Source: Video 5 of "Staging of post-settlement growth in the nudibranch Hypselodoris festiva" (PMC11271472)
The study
The authors rear the chromodorid sea slug Hypselodoris festiva from eggs to adults in the laboratory at 22 °C, feed the juveniles the sponge Dysidea sp., and divide growth after settlement into stages using features visible from outside.

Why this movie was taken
It belongs to the description of juvenile stage J3 (begins about 36 days after hatching) and shows one live, untreated juvenile in the last few days of that stage. It was presumably filmed through a stereomicroscope, the setup used for juveniles up to 7 mm. There is no fluorescent marker; colours are natural. In this species' juveniles, yellow mantle pigment can look whitish under strong microscope light, blue pigment lies inside the margin, and rhinophores (paired sensory organs near the front) carry vermilion pigment. Single panel; printed labels put posterior at left and anterior at right, and a later white ellipse and arrow mark the region of the intestine. No clock or scale bar is visible in the frames seen; frame interval is not stated, and many frames are repeats.

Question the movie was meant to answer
What can be seen of the gut through the mantle at this stage, and does anything inside the body move, where and how?

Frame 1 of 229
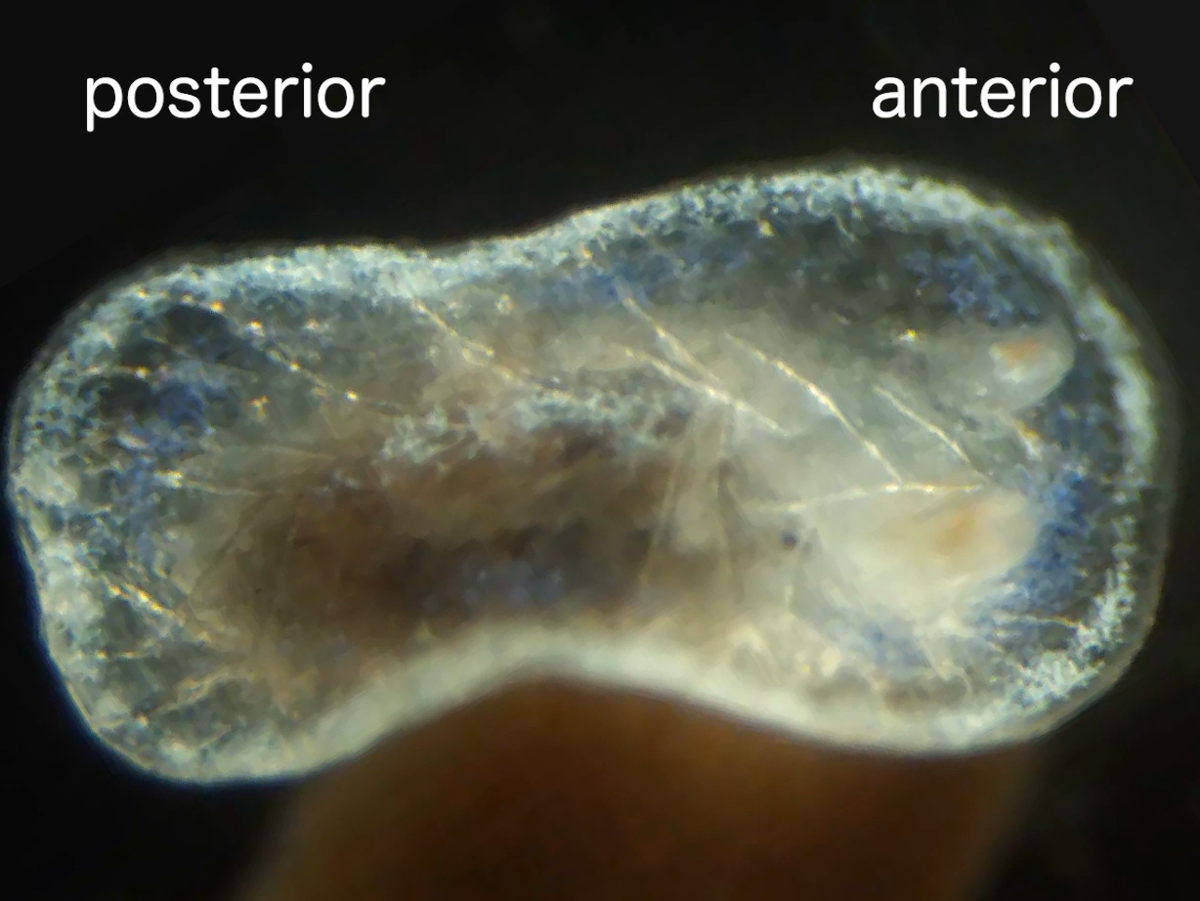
This juvenile sea slug wears a mantle thin enough to expose its gut. In dorid nudibranchs generally, a muscular buccal mass takes in sponge tissue, the oesophagus carries it to the stomach, and a large digestive gland absorbs and digests it inside its cells. The intestine leaves the stomach, loops, and runs back along the right side to a posterior anus, moved along by muscle and cilia.

Here the brown mass filling the middle and rear of the body is most likely the digestive gland, its colour probably from gland cells and ingested food. The paler tissue ahead of it probably includes the foregut and head organs. Two blunt rhinophores with vermilion pigment mark the head, and a small dark spot behind the nearer one is probably an eye beneath the skin. Whitish-looking pigment lines the mantle margin, with blue patches inside it; the bright, needle-like rods are probably mantle spicules. No gill plume is evident at the rear.

The body is bent, concave on its right side, so body-wall muscle could also shift the organs. The test is whether something inside moves independently of the mantle. The intestine cannot yet be traced with confidence, and one still frame cannot show movement.

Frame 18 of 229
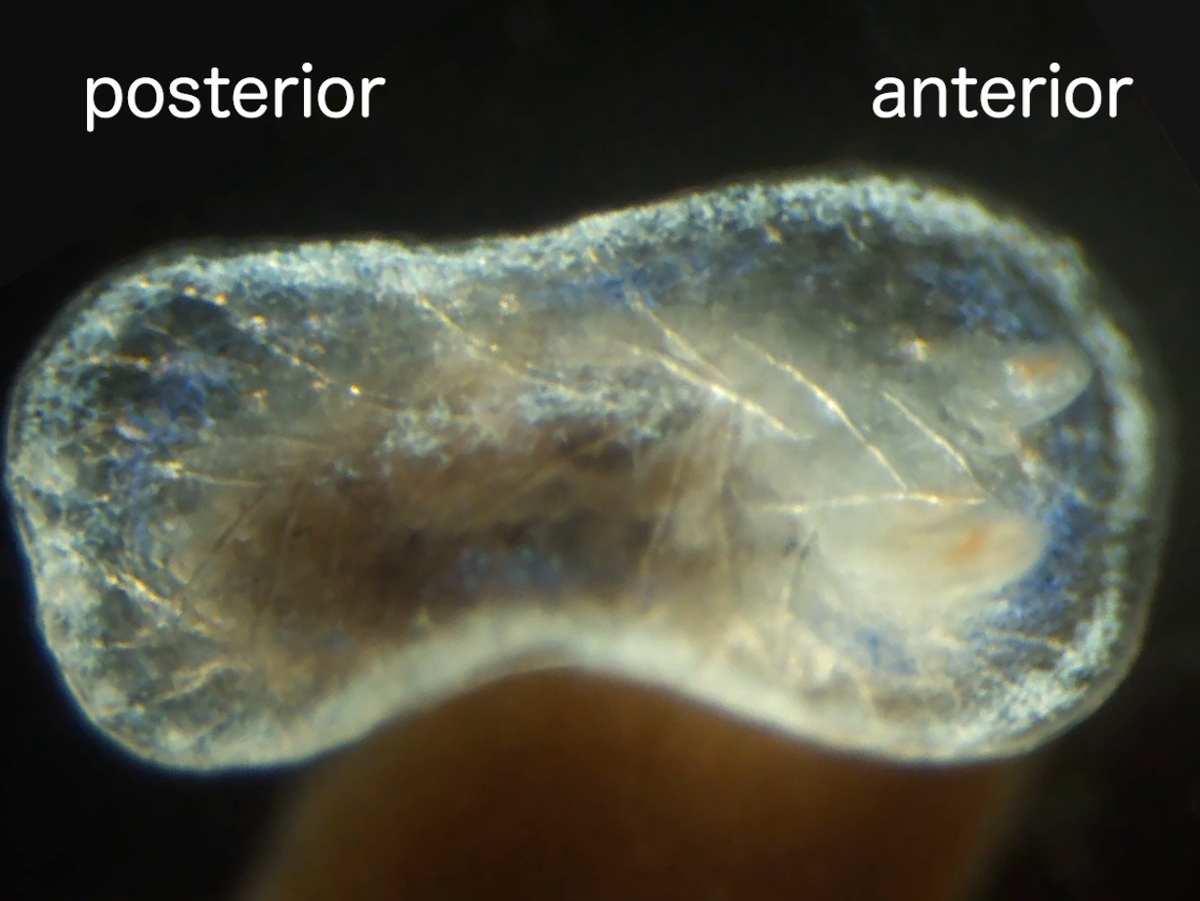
The juvenile turns slowly as a whole and, inside it, the gut makes a quick movement of its own. The head and front margin swing toward the animal's right while the tail swings left, about two degrees of turn, and the midbody narrows by about 2%. Body-wall muscle working against the blood-filled body cavity, with the foot pivoting underneath, probably does this. Both rhinophores are mostly carried by the turn; the left tip also looks slightly more tapered, perhaps a little extended or tilted. The presumed eye spot fades, probably from tilt or focus.

Between frames 8 and 11 dark viscera suddenly bulge beneath the whitish mantle pigment and press a dent into the left side of the pale band behind the head, while the pigment above keeps its pattern. The dent deepens through frame 18. A local squeeze of gut muscle fits this speed and place, but the body is bending at the same time and could push the viscera.

Farther back, over the rear of the brown mass, two neighbouring patches darken and brighten in alternation every few frames. That rhythm fits the two chambers of a heart.

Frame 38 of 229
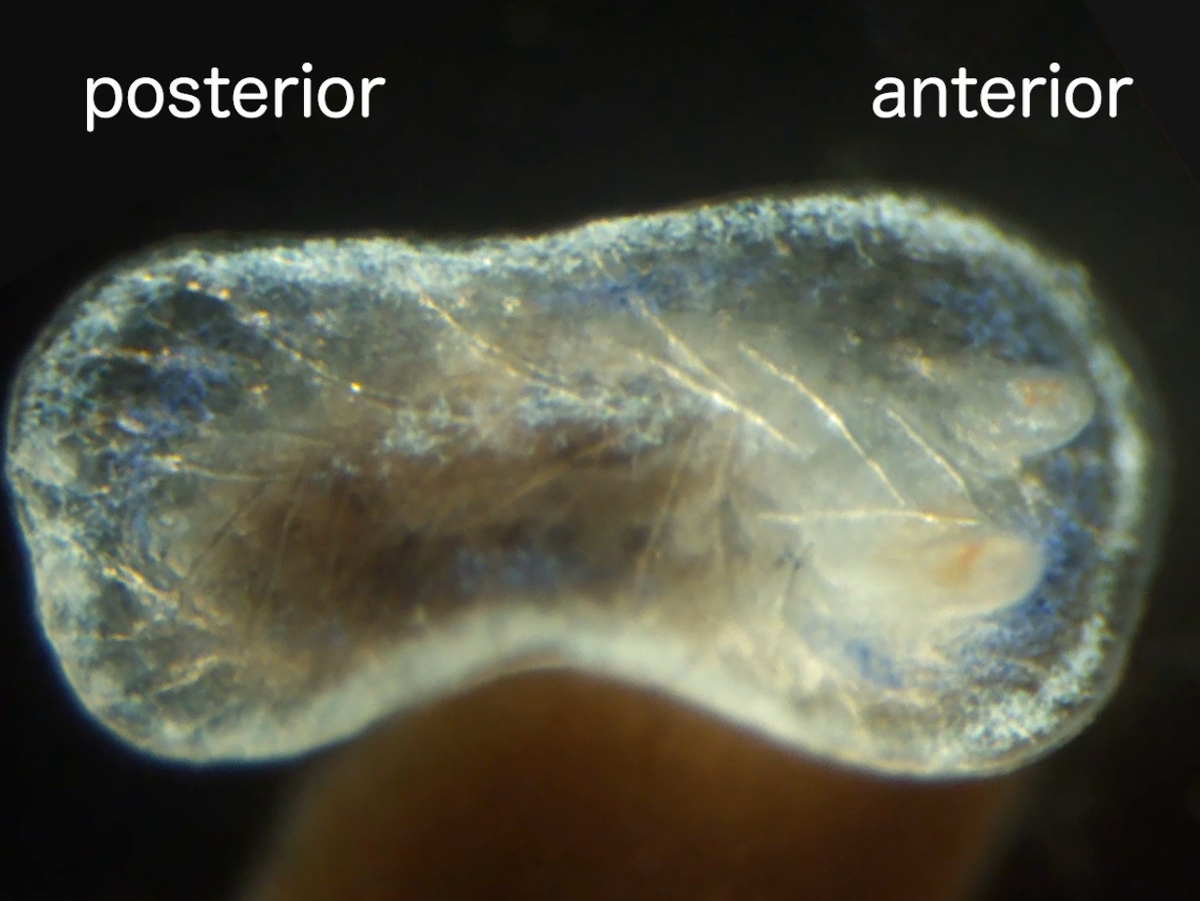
The juvenile keeps turning steadily, its head toward its right and its tail a little toward its left, by about another two degrees. The concave right flank becomes no deeper, so this is now mostly a pivot of the whole animal rather than a stronger bend. Creeping on one part of the foot could pivot it so, with body-wall muscle holding the curve. Both rhinophores and the head rods ride along with the skin. The presumed eye spot is clearer again, which supports tilt or focus as the reason it faded.

Inside, the dent in the left side of the pale band recedes: the dark viscera bulge less after about frame 25, and by 28 the band's edge runs nearly straight again. The whitish pigment above keeps its pattern throughout. A gut segment that squeezed and then relaxed would look like this, lasting roughly 17 frames from start to finish. The body was turning all the while, so passive pushing is not excluded, and no constriction can be seen travelling along the band. Over the rear of the brown mass, the two alternating patches go on pulsing.

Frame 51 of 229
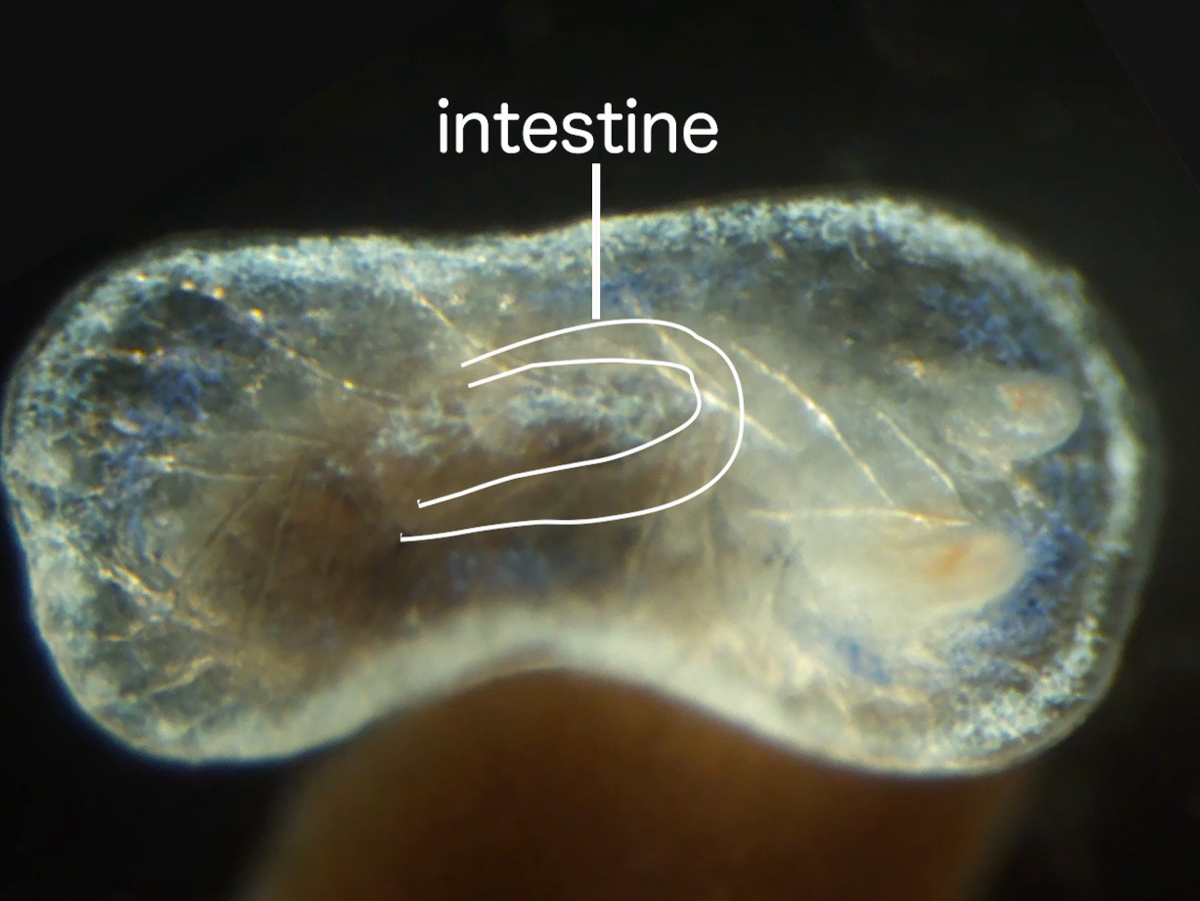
The authors' outline now identifies the intestine as a hairpin loop: it bends behind the head, and its two limbs run rearward, one toward the left and one nearer the midline, around the whitish mantle pigment. This corrects my first note, since some pale tissue at the front of the brown mass is the intestine's bend rather than foregut. The pale band dented earlier is the midline limb, and the dent lay at its front, just behind the bend. Both traced ends stop over the viscera, so the links to stomach and anus remain unseen.

The limb is quiet in this interval. Its left edge keeps the straightened course it had regained, with no second dent before the outline covers it, so the earlier squeeze was a single episode rather than a steady rhythm.

The turn ends, and from about frame 45 the skin of the head and back slides rearward by about 1% of body length, carrying both rhinophores, while the margins move less. Retractor or body-wall muscle probably draws the back's skin over the blood-filled body. The gut keeps its shape through this pull.

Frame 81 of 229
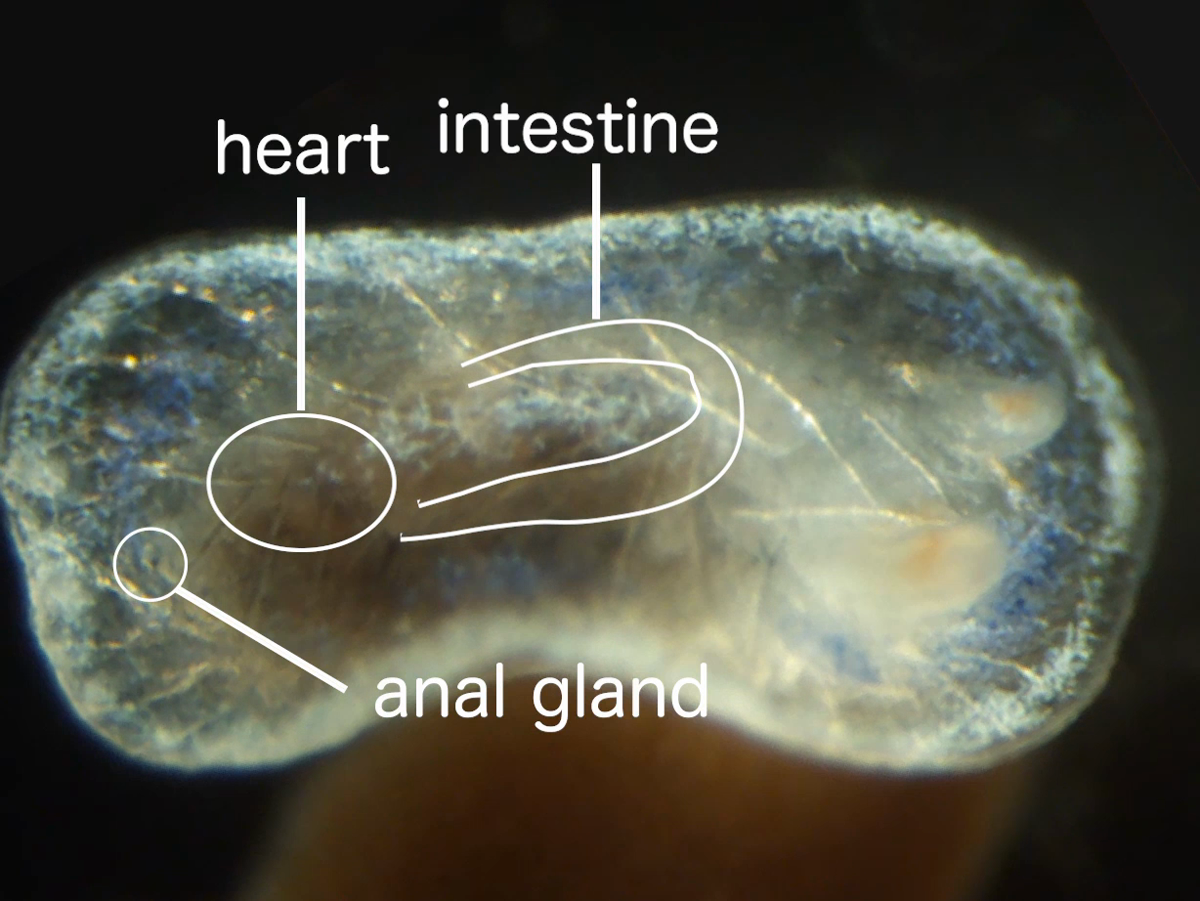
The heart is beating. The authors' labels place it over the rear of the brown mass, exactly where two patches have been pulsing. Its front half brightens as its rear half darkens, then the reverse, with a border between them and little such flicker in the tissue around. Two chambers filling and emptying in turn would do this; in dorids generally a rear auricle receives blood from the gill region and passes it to a ventricle in front, so these are probably the two. One cycle takes about eight frames, though new images arrive only every three or four frames, so the true beat could be faster. The few small specks that persist among the changing shades are probably mantle pigment above it.

The anal gland lies near the rear margin, just right of the midline. In other nudibranchs it accompanies the anus, so the intestine probably ends nearby.

The skin of the back and head goes on sliding rearward, by a little over 1% of body length, while the tail and front margins hardly move; the rhinophores are carried with it. Despite this shift and the beating nearby, the outlined midline limb shows no new dent.

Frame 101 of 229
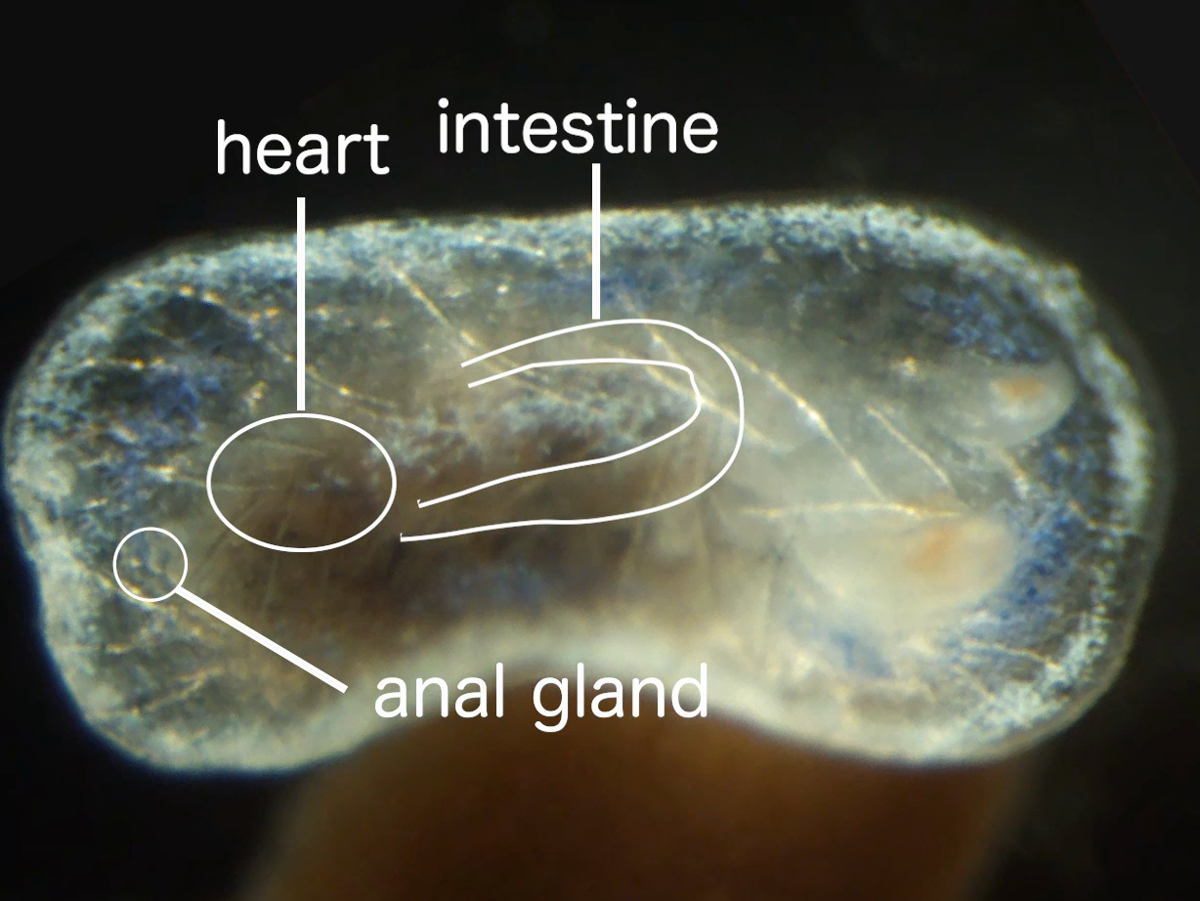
The juvenile stops drawing its back rearward and begins moving forward as a whole, while its head swings toward its left. After a nearly still phase, tail margin, back pigment, head rods and front margin all advance together, most of it in the last step of the interval. The head swing is steadier and begins to undo the earlier rightward turn. Creeping on the foot would carry tail and head forward by similar amounts; passive drift is possible because the foot is hidden. The left flank continues a gradual filling, and its shallow dent is gone, probably as body-wall muscle relaxes and blood pressure rounds the trunk.

The heart keeps beating, its front and rear halves still trading light and dark about every eight frames, although the animal's pace changes. Nothing obvious ties the heartbeat to the start of movement.

Brown shading near the intestine changes only slightly, and the midline limb shows no dent. The drawn outlines stay fixed while the animal moves beneath them, so displacement against them is not gut movement. The intestine therefore appears to rest between squeezes.

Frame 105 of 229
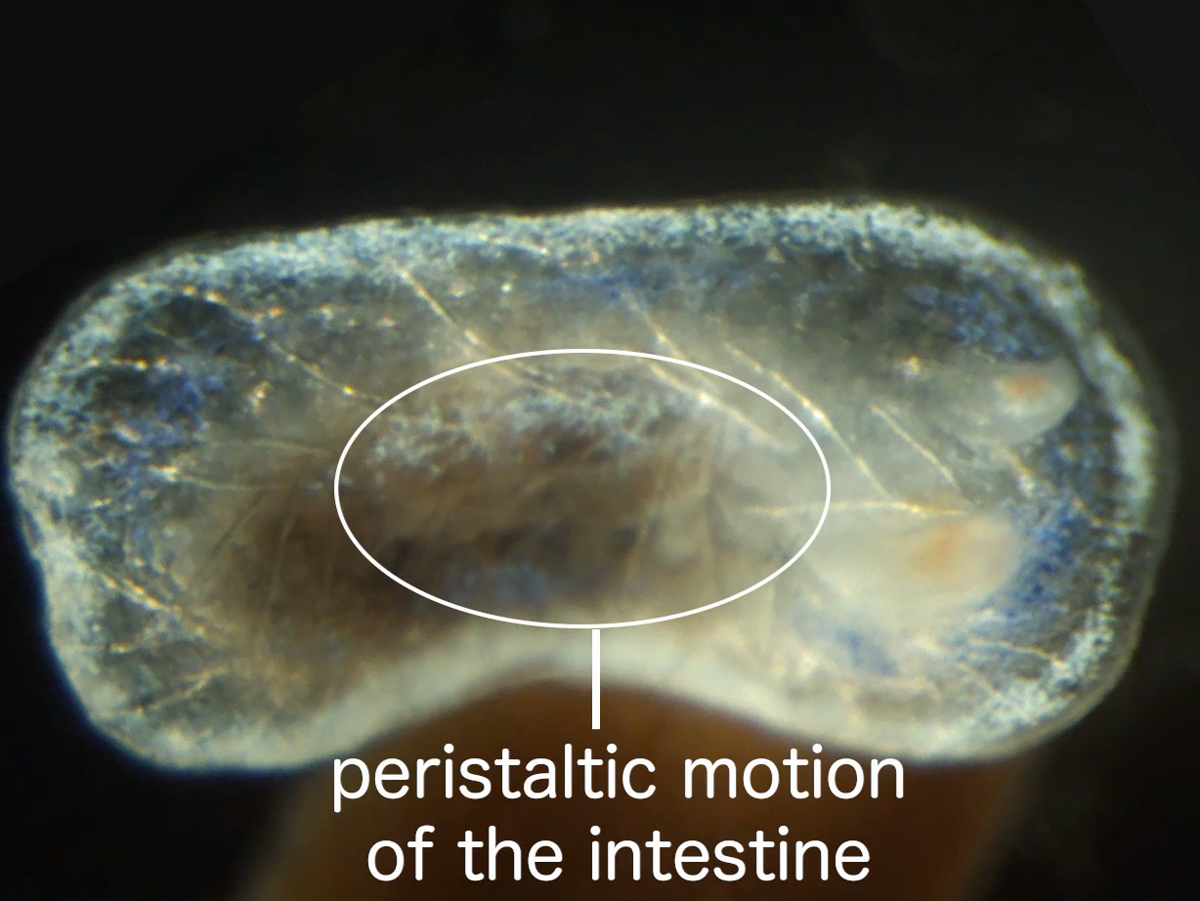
The intestine is now identified by the authors as moving by peristalsis, and their ellipse covers its front bend and both limbs, plus the neighbouring brown viscera. In gut generally, circular muscle narrows the tube behind its contents while the stretch ahead relaxes, so a constriction travels along it.

At this moment the midline limb is not visibly contracting. Removing the drawn outline uncovers more of the pale band and makes it look broader, but its shade and that of the viscera beside it stay almost the same, and its uncovered left edge runs smoothly, without a dent. The label therefore names an activity rather than marking a contraction in progress.

The juvenile itself moves forward by a small step, with tail, back and head shifting together and the body hardly changing shape. This continues the advance that had just begun and shows no jump at the change of label, so creeping or drift explains it better than a cut in the film. The earlier dent remains the only gut movement seen so far.

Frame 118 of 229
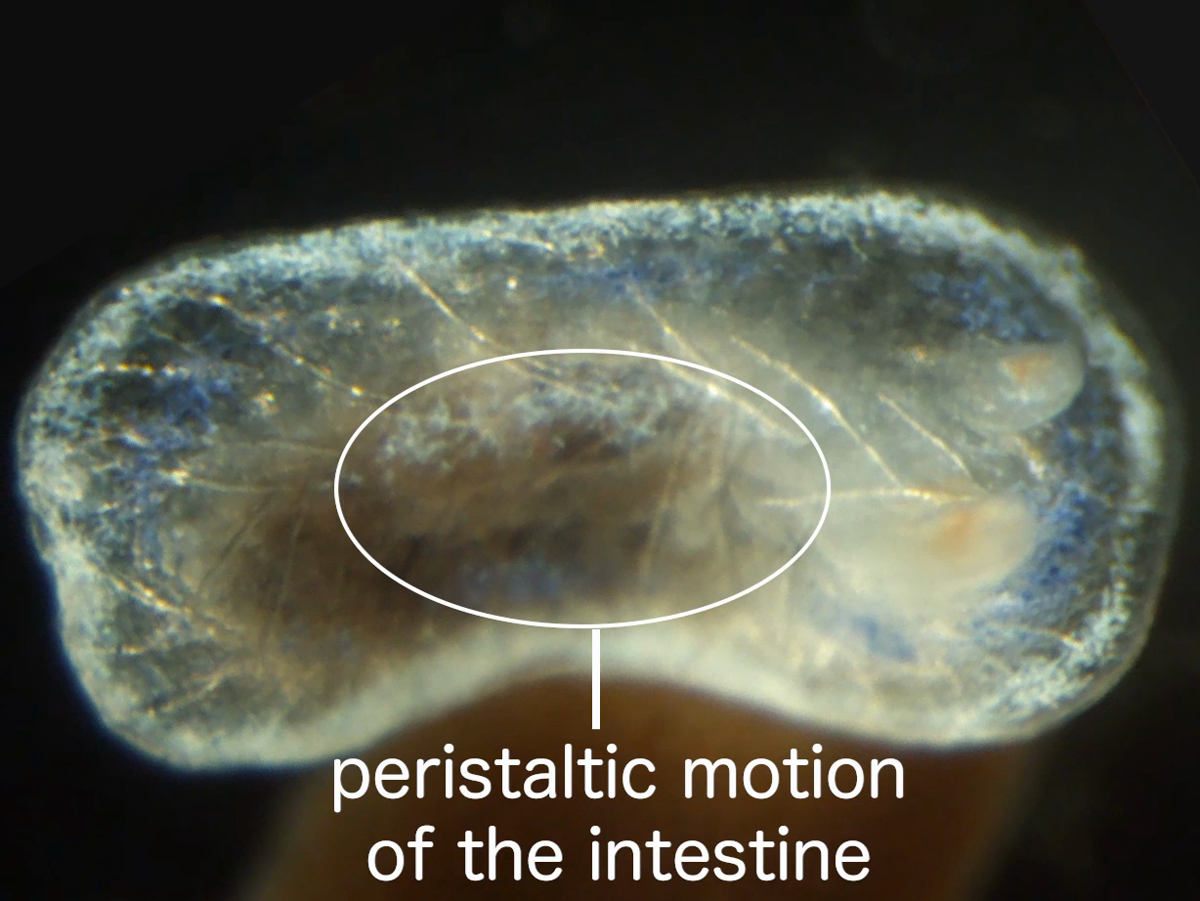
The juvenile creeps or drifts forward as a whole, by a little under 1% of its length, while its head swings about one and a half degrees back toward its left. Tail, back pigment, rods and front margin all advance, those on the right side farther than those on the left, as a leftward turn requires. The left rhinophore's smaller advance comes from the same geometry, not from shortening; it keeps its place relative to the head skin. The trunk keeps its width, so body-wall muscle is steering rather than squeezing. Slow gliding on foot cilia and muscle could carry the animal, as in sea slugs generally, though the foot is hidden.

The intestine stays quiet. The midline limb keeps its outline and nearly the same shade relative to the pigment above, apart from a thin, faint darkening along its left edge. Nothing here narrows as a contracting segment would. The animal can thus move and turn without visibly deforming this part of the gut, which makes passive pushing a weaker general explanation for the earlier dent.

